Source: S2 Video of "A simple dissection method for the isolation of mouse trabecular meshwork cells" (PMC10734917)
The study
The authors cut strips of cornea with attached trabecular meshwork (TM, the outflow tissue of the eye) from enucleated mouse eyes, culture them in 6-well plates, and test the cells obtained for TM cell features.

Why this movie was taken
The dissection was set up in pigmented C57BL/6J mice, where the TM is visible as a pigmented band. Here it was tried in albino FVB/N mice, whose TM lacks pigment, by cutting a strip along the cornea-sclera border. The time-lapse was taken 6 days after dissection. Left panel: phase contrast; right panel: bright field, apparently the same field, where pigment would appear dark. No fluorescent marker is used, and no added beads or melanin are mentioned for this movie. The dark tissue at the right of each panel is labelled "TM/Cornea stripe". The printed clock runs from 0:00:00 to 45:50:14 (read as h:min:s; units not printed). Scale bar 1000 µm.

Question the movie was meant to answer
What happens around a cultured cornea/TM strip from an albino mouse, how do any cells there behave over time, and is pigment visible in them?

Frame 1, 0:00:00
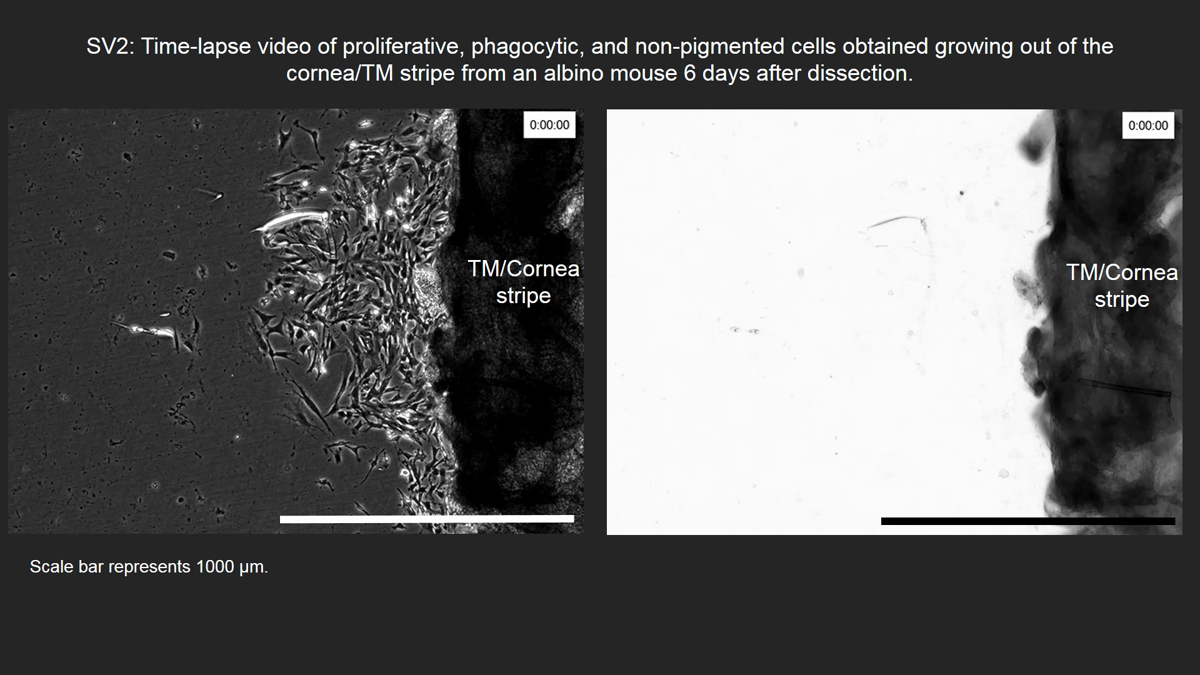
The cut strip of albino cornea and TM is acting as an explant: cells leave the tissue, attach to the plastic and spread over it. In the eye, TM cells line the collagen beams and sheets of the aqueous outflow path, where they maintain matrix, contract, and engulf debris and shed pigment. Human TM explants likewise yield cells that migrate out and proliferate (PMC6667097). Cutting the tissue and adding growth medium probably releases cells from a quiet state. The movie tests whether an unpigmented strip yields such cells, and how they move, multiply and handle particles.

By this point, 6 days after dissection, outgrowth is well established. Spindle-shaped and branched cells form a crowded sheet reaching roughly 650 µm from the cut edge in its upper and middle parts but only about 450 µm in the lower part, packed near the strip and looser at the front, where individual cells extend long processes onto open plastic. A few rounded, phase-bright cells could be dividing, loosely attached or dying; one frame cannot tell. The cells almost vanish in bright field, so they carry no obvious pigment; the strip itself is dark there probably because thick tissue blocks light. The exception is one opaque speck about 13 µm across within the upper sheet, far larger than a single pigment granule. Particles lie ahead of the front, but uptake is not yet shown. Shape alone cannot separate TM cells from corneal stromal or scleral fibroblasts.

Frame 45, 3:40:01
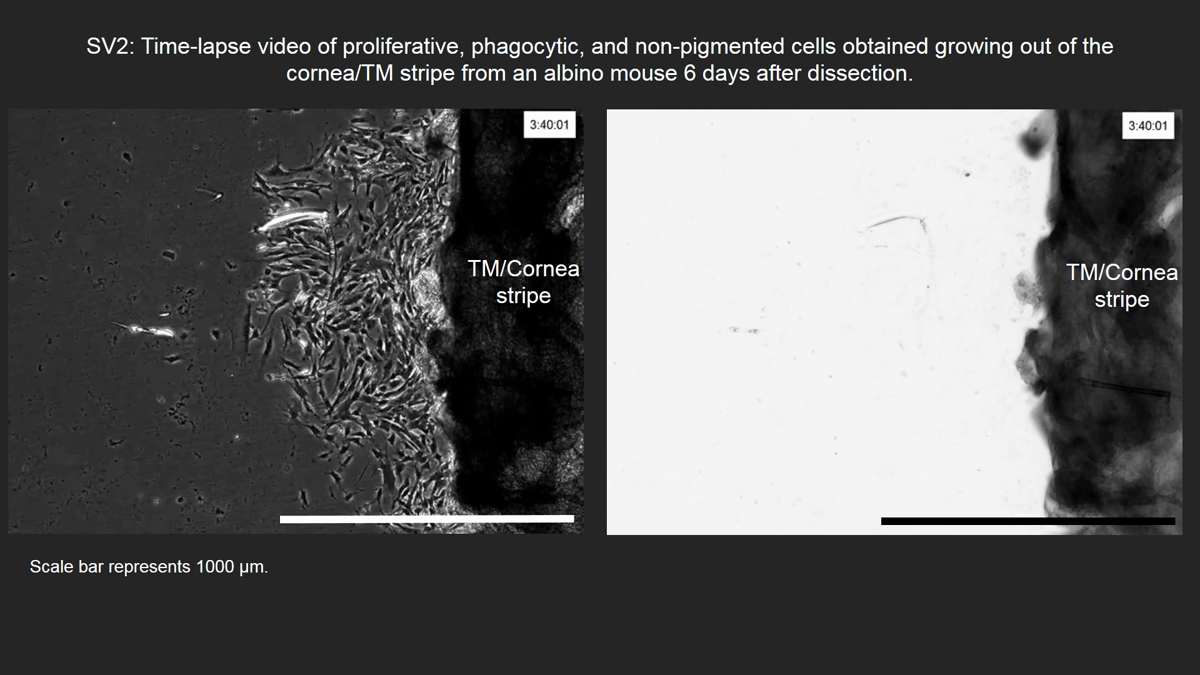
The outgrowth is filling in and reorganising more than it is advancing. Over 3 h 40 min, cells occupy the notch in the lower half of the sheet and spread onto the sparse ground below it, while the farthest edge stays about 650 µm from the strip. Cells shift position and shape within hours, so they are actively crawling, probably through actin-driven protrusion and adhesion turnover. Neighbours now lie more parallel, many pointing outward, as crowded spindle cells commonly do when contact steers them.

The rounded, bright cells seen at the start are mostly gone, and others rounded up elsewhere and disappeared in between. At the lower front one cell stays a compact bright ball for about an hour, lengthens by 3:20, and at 3:40 is two bodies about 50 µm apart, which fits a division. Division as well as migration therefore probably fills the sheet.

Isolated cells ahead of the sheet also wander near the fragments, yet the main particle cluster remains. In bright field, the opaque speck in the upper sheet travels about 65 µm, mostly parallel to the strip, while fixed debris stays put; a crawling cell may be carrying it, inside or on its surface. The cells themselves still show no obvious pigment.

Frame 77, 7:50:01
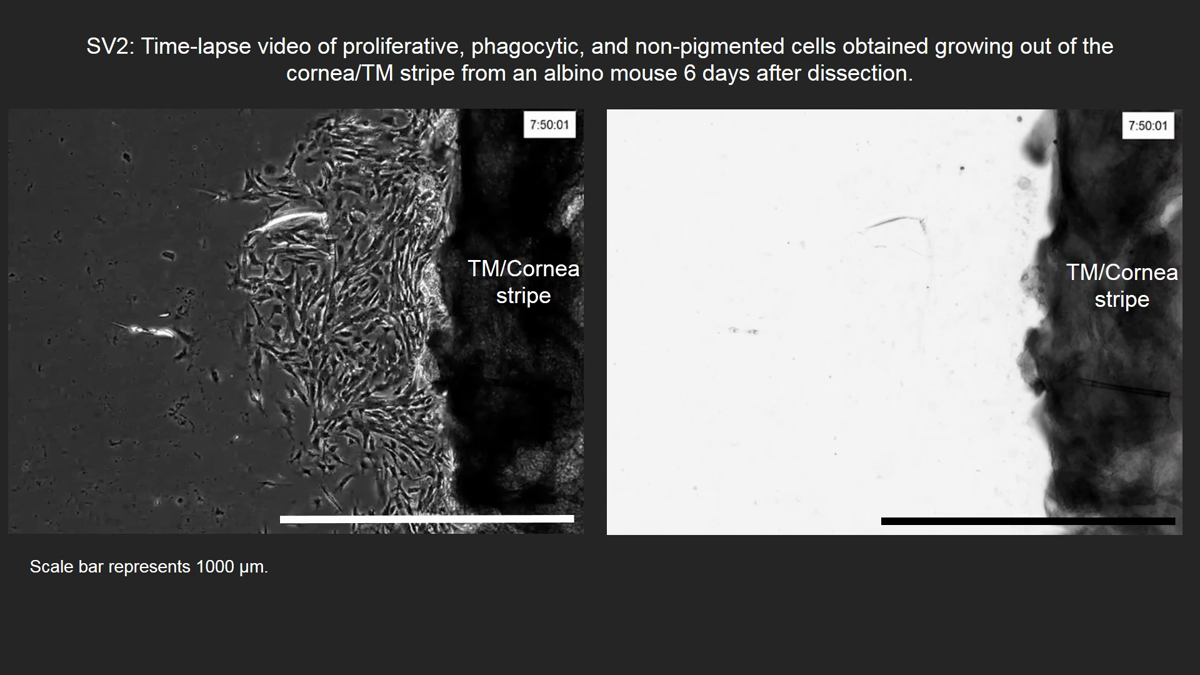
The outgrowth keeps thickening and now edges forward: over about 4 h the front's leading cells reach roughly 700 µm from the strip, against about 650 µm before. Cells that stood apart just ahead of the middle of the front are now part of its fringe, so the sheet gains ground partly by catching up with its scouts. The lower region fills further with spindle cells fanning outward, while many cells near the middle of the strip lie along its edge, so crowding seems to set local streams rather than one outward direction.

Rounded, bright cells were scattered through the sheet early in this interval, peaking near 4:20 to 4:50, then became scarce as density rose. That fits a wave of mitotic rounding and respreading: one ball at the lower front is two-lobed at 4:30 and gives way to two darker, flattening bodies by 5:00, probably daughters. Not every bright body is a dividing cell, since a loose clump also passes over the upper sheet between 4:10 and 5:00.

A cell now appears to touch the large fragment ahead of the front, but the fragment stays intact: contact, not demonstrated engulfment. Bright field still shows no obvious cell pigment.

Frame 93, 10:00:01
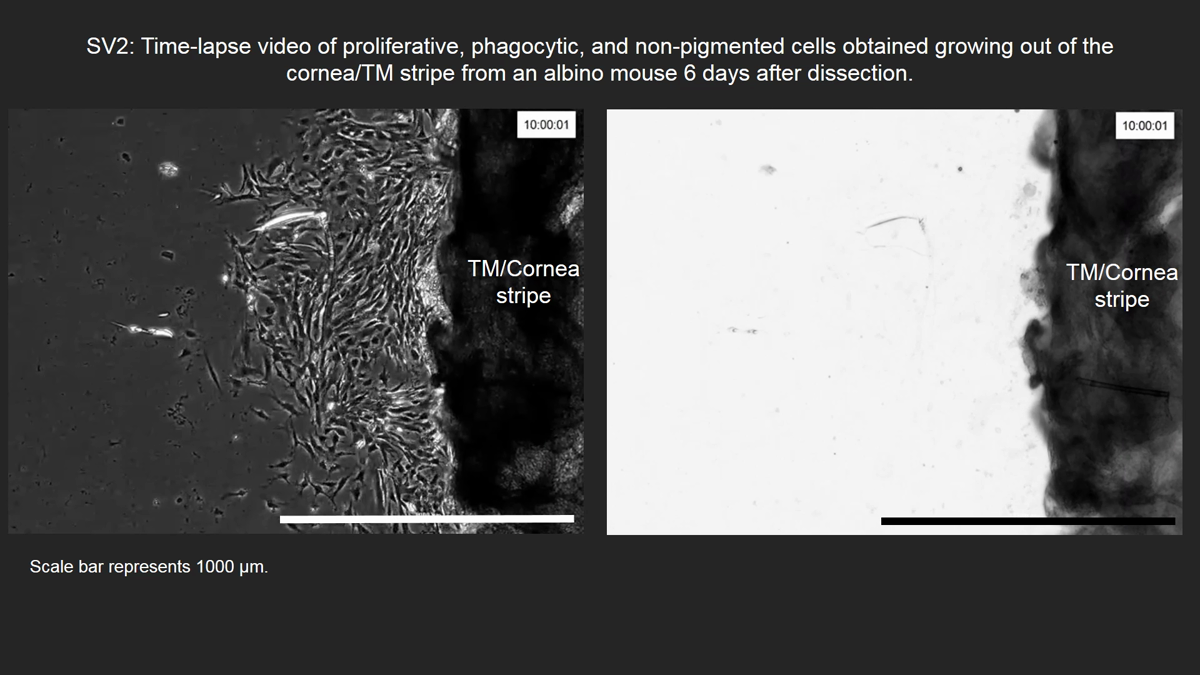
The cells keep cycling and crawling: over about 2 h the middle of the front advances slightly, with leading cells going from roughly 700 to 750 µm from the strip. The uppermost arm of the front has reached a thin fibre stuck to the plastic, and a cell extends along the gap to touch it; the fibre itself keeps its place, so this is contact with debris rather than a long trailing process.

Rounded, bright cells appear through the sheet within 20 to 40 min and mostly vanish within the hour, with another group appearing by 10:00, mainly in the lower sheet. At the lower front, two neighbouring cells round up by 8:20. One is a bright ring until 8:40, becomes lobed at 8:50 and is two bodies by 9:00, which respread as neighbours by 9:30. That is a division, complete in little over an hour, and makes the same explanation likely for many of the other roundings. Some may still be loose cells: one bright cluster shifts about near the strip's lower edge.

A grey clump about 60 µm wide also enters ahead of the upper front at about 8:40 and drifts slowly over open plastic. It is probably shed tissue or debris rather than a pigmented outgrowth cell, and no cell takes it up. The spread cells remain without visible pigment.

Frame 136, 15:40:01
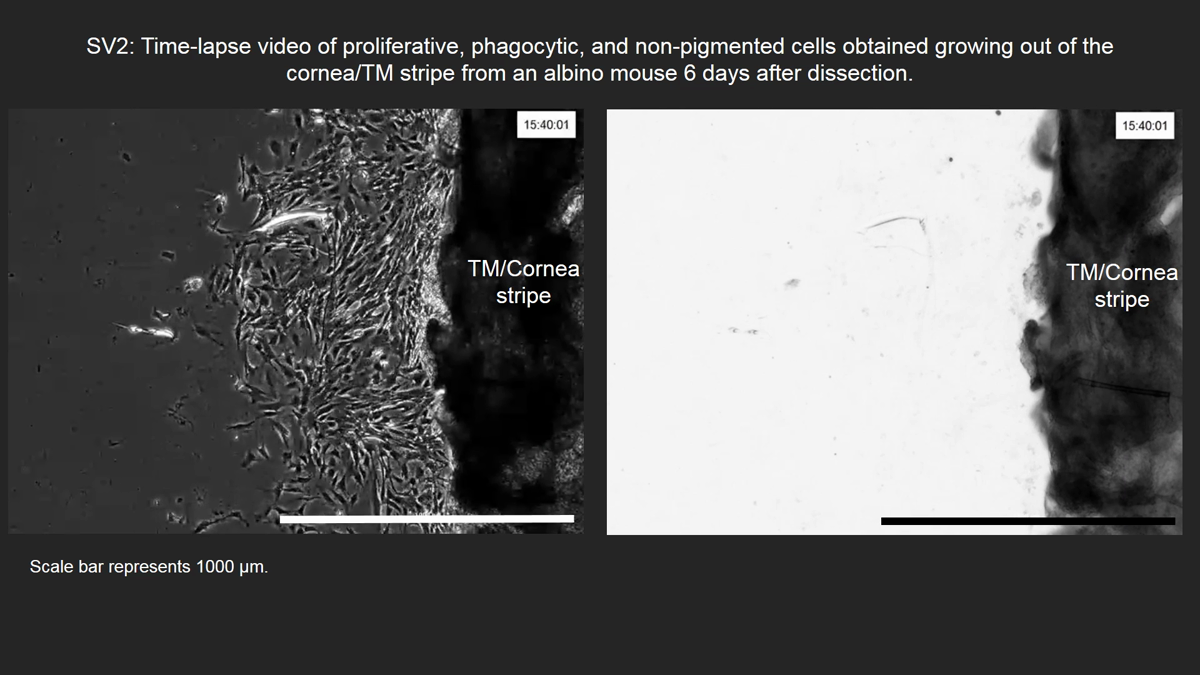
The outgrowth now gains mainly by filling and aligning, while its middle front creeps from about 750 to 800 µm from the strip over nearly 6 h. In the lower sheet, spindle cells arrange into a fan radiating from one crowded spot, probably as contact alignment, division and local pulling between cells combine. Sparse cells thicken the fringe there, and others now lie on previously bare ground near the field's lower border, perhaps from outside the view. The upper arm lets go of the fixed fibre by 11:30 and draws back, leaving one or two cells beside the fibre, so advance remains reversible.

Rounded cells keep appearing briefly, including a close bright pair around 11:50 that is gone an hour later, plausibly dividing.

The grey clump follows a curved path of roughly 600 to 700 µm over open plastic, then approaches the front. Fixed fragments nearby stay put, so it may be a crawling cell or cluster, but drifting debris remains possible. In bright field the opaque speck in the upper sheet shifts about 45 µm, again against fixed surroundings, as if carried. Neither is evidence of engulfment, and the spread cells still lack visible pigment.

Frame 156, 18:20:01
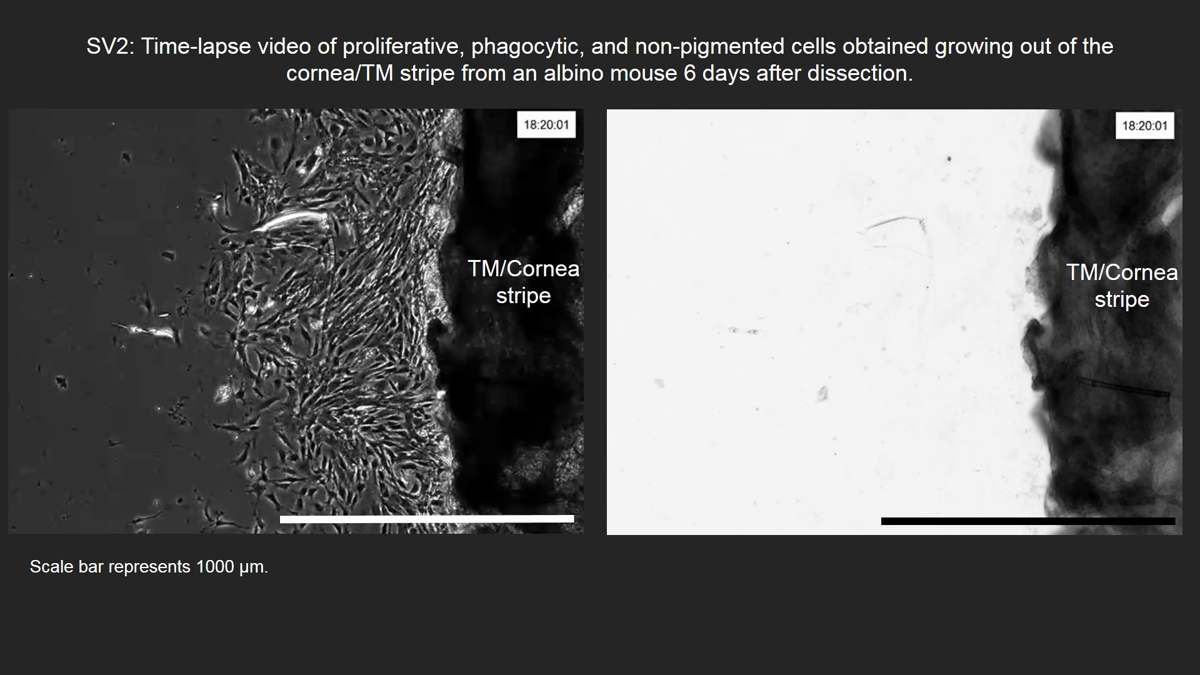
The outgrowth is consolidating: over 2 h 40 min the leading cells of the middle front stay near 800 µm from the strip, while spindle cells crowd the looser ground behind it and lengthen into an oblique parallel stream beside the lower fan. The sparse lower fringe fills outward at the same time, its dense edge gaining roughly 90 µm, so the front becomes more even. Division and contact alignment probably pack the sheet faster than its leading cells move. Rounded cells keep appearing, increasingly along the middle front, and most are gone within an hour. At the lower front one rounds to a ring at 16:00, enlarges by 16:30 and is replaced by two darker, respreading bodies by 17:00, a likely division.

The grey clump hovers near the front, then speeds up to about 7 µm per minute, far faster than the spindle cells. A second clump has entered from open plastic and recently travels in roughly the same direction. That shared motion favours loose tissue or cell clusters carried by the medium over a crawling cell, though active movement is not excluded. The first clump brushes the large fragment and moves on, leaving it in place, so no uptake is shown. The spread cells still show no visible pigment.

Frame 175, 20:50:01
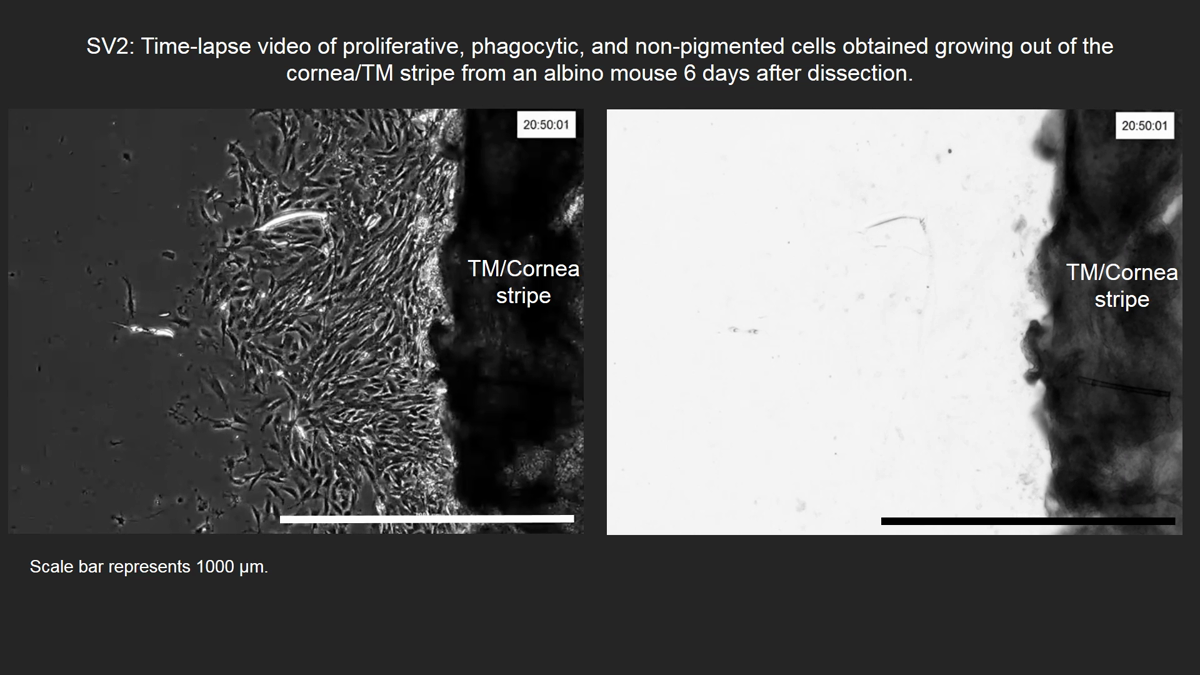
The outgrowth keeps packing and aligning behind a nearly stationary middle front, still about 800 µm from the strip, while its scouts explore. The rounded cells along that front at 18:20 are mostly gone by 19:30. Beside the fixed fibre at the upper front, one bright body already two-lobed at 18:20 respreads as two cells lying side by side by 19:40, so at least some of this rounding is division. A bright patch appears at the crowded centre of the lower fan by 20:00 and persists to 20:50, longer than most earlier roundings; it may be piled-up cells or lodged material.

At the lower front, branched cells extend roughly 100 µm onto open plastic and reach a scatter of small dark particles. A slender cell now also reaches the large fragment from its outer side. These contacts offer opportunities for phagocytosis, but the particles remain and internalisation is not resolved.

The first grey clump crosses over the sheet at up to 10 µm per minute, then leaves, strengthening the case for loosely floating material. The spread cells still lack visible pigment.

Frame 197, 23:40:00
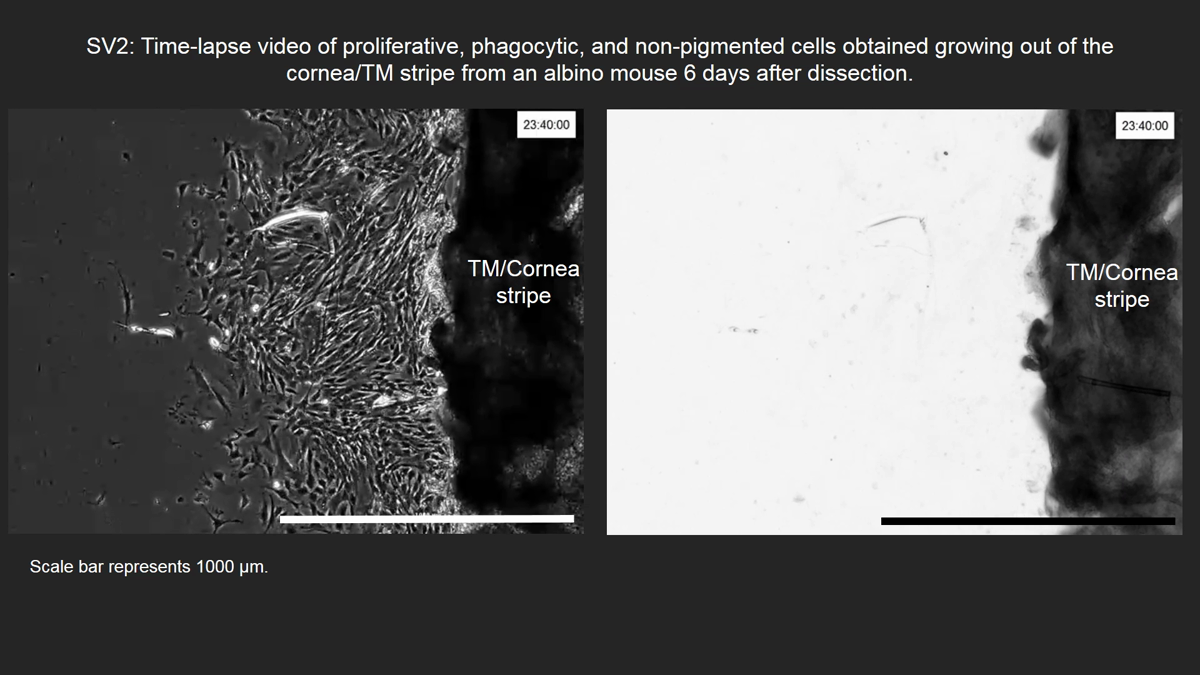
The outgrowth resumes its advance, but as a loosened fringe rather than a solid edge: over nearly 3 h, cells in the middle front spread from about 800 to nearly 900 µm from the strip, with bare gaps between them. Behind them, spindle cells stay packed in long parallel streams. Crowding and division probably supply cells, while those at the margin lose neighbour contacts and crawl more freely.

The bright patch at the fan's centre shrinks by 21:40 and is gone by 22:10, so it was temporary piling or rounding, or loose material, rather than something permanently lodged. New rounded cells appear along the middle front by 23:40, consistent with continuing division, though loosening or death cannot be excluded.

At the lower front, one scout is now long and slender beside the small particles, and a bright rounded body sits among them. The particle scatter and large fragment remain, so uptake is still unproven. The spread cells show no visible pigment.

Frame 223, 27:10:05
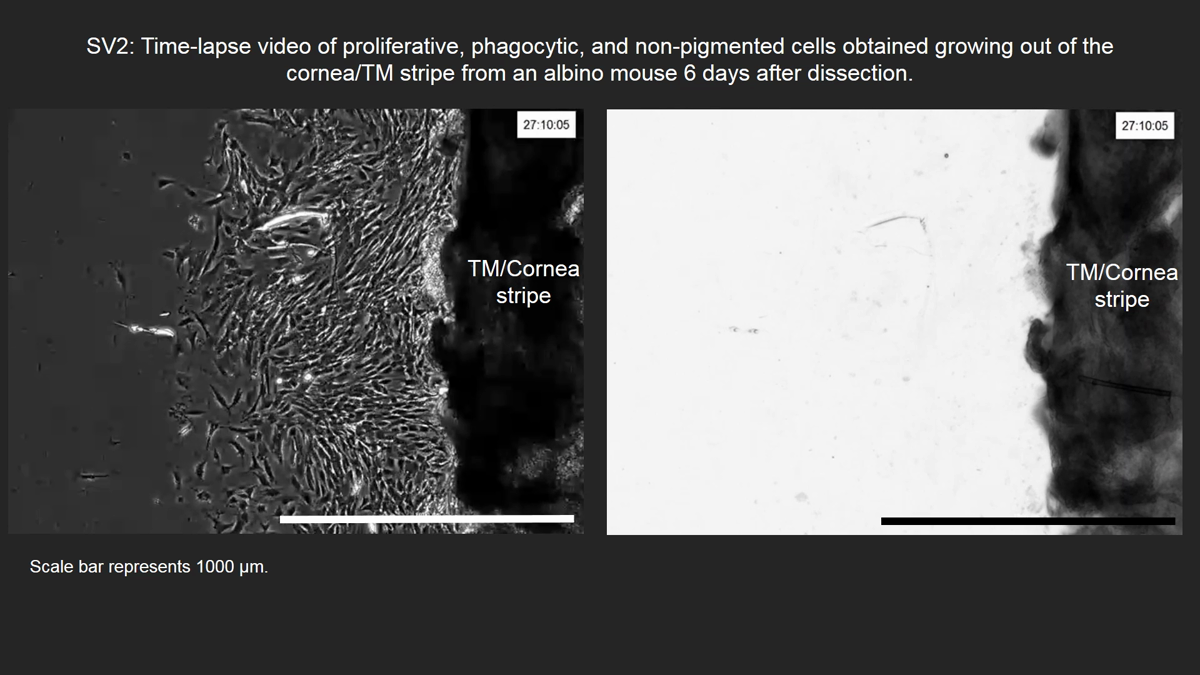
The outgrowth holds its reach at about 900 µm from the strip and turns the loosened fringe into a more continuous band. Spindle and branched cells occupy the gaps in the middle front, while those behind stay packed in parallel streams. Division supplies cells as crawling redistributes them, and here it can be followed. A rounded cell at the middle front is a ring at 24:00, two-lobed by 24:20 and respreading at 24:30. Ahead of the upper front, a broad, thin cell contracts at 26:20, is a bright ball by 26:30, lengthens by 27:00 and is two-lobed at 27:10. Such a cell standing alone cannot be mistaken for neighbours piling up.

The scouts' contacts with debris stay at contact. The slender cell touching the large fragment still reaches it at 25:30 and has pulled away by 26:00, leaving the fragment in place. At the lower front, cells move around and touch the small-particle scatter, which keeps its pattern through 27:10, so nothing here shows particles being taken up.

A lone scout has also crawled to nearly 1200 µm from the strip near the field's lower border, far ahead of the band, where it lies stretched and spindle-shaped. The spread cells still show no pigment.

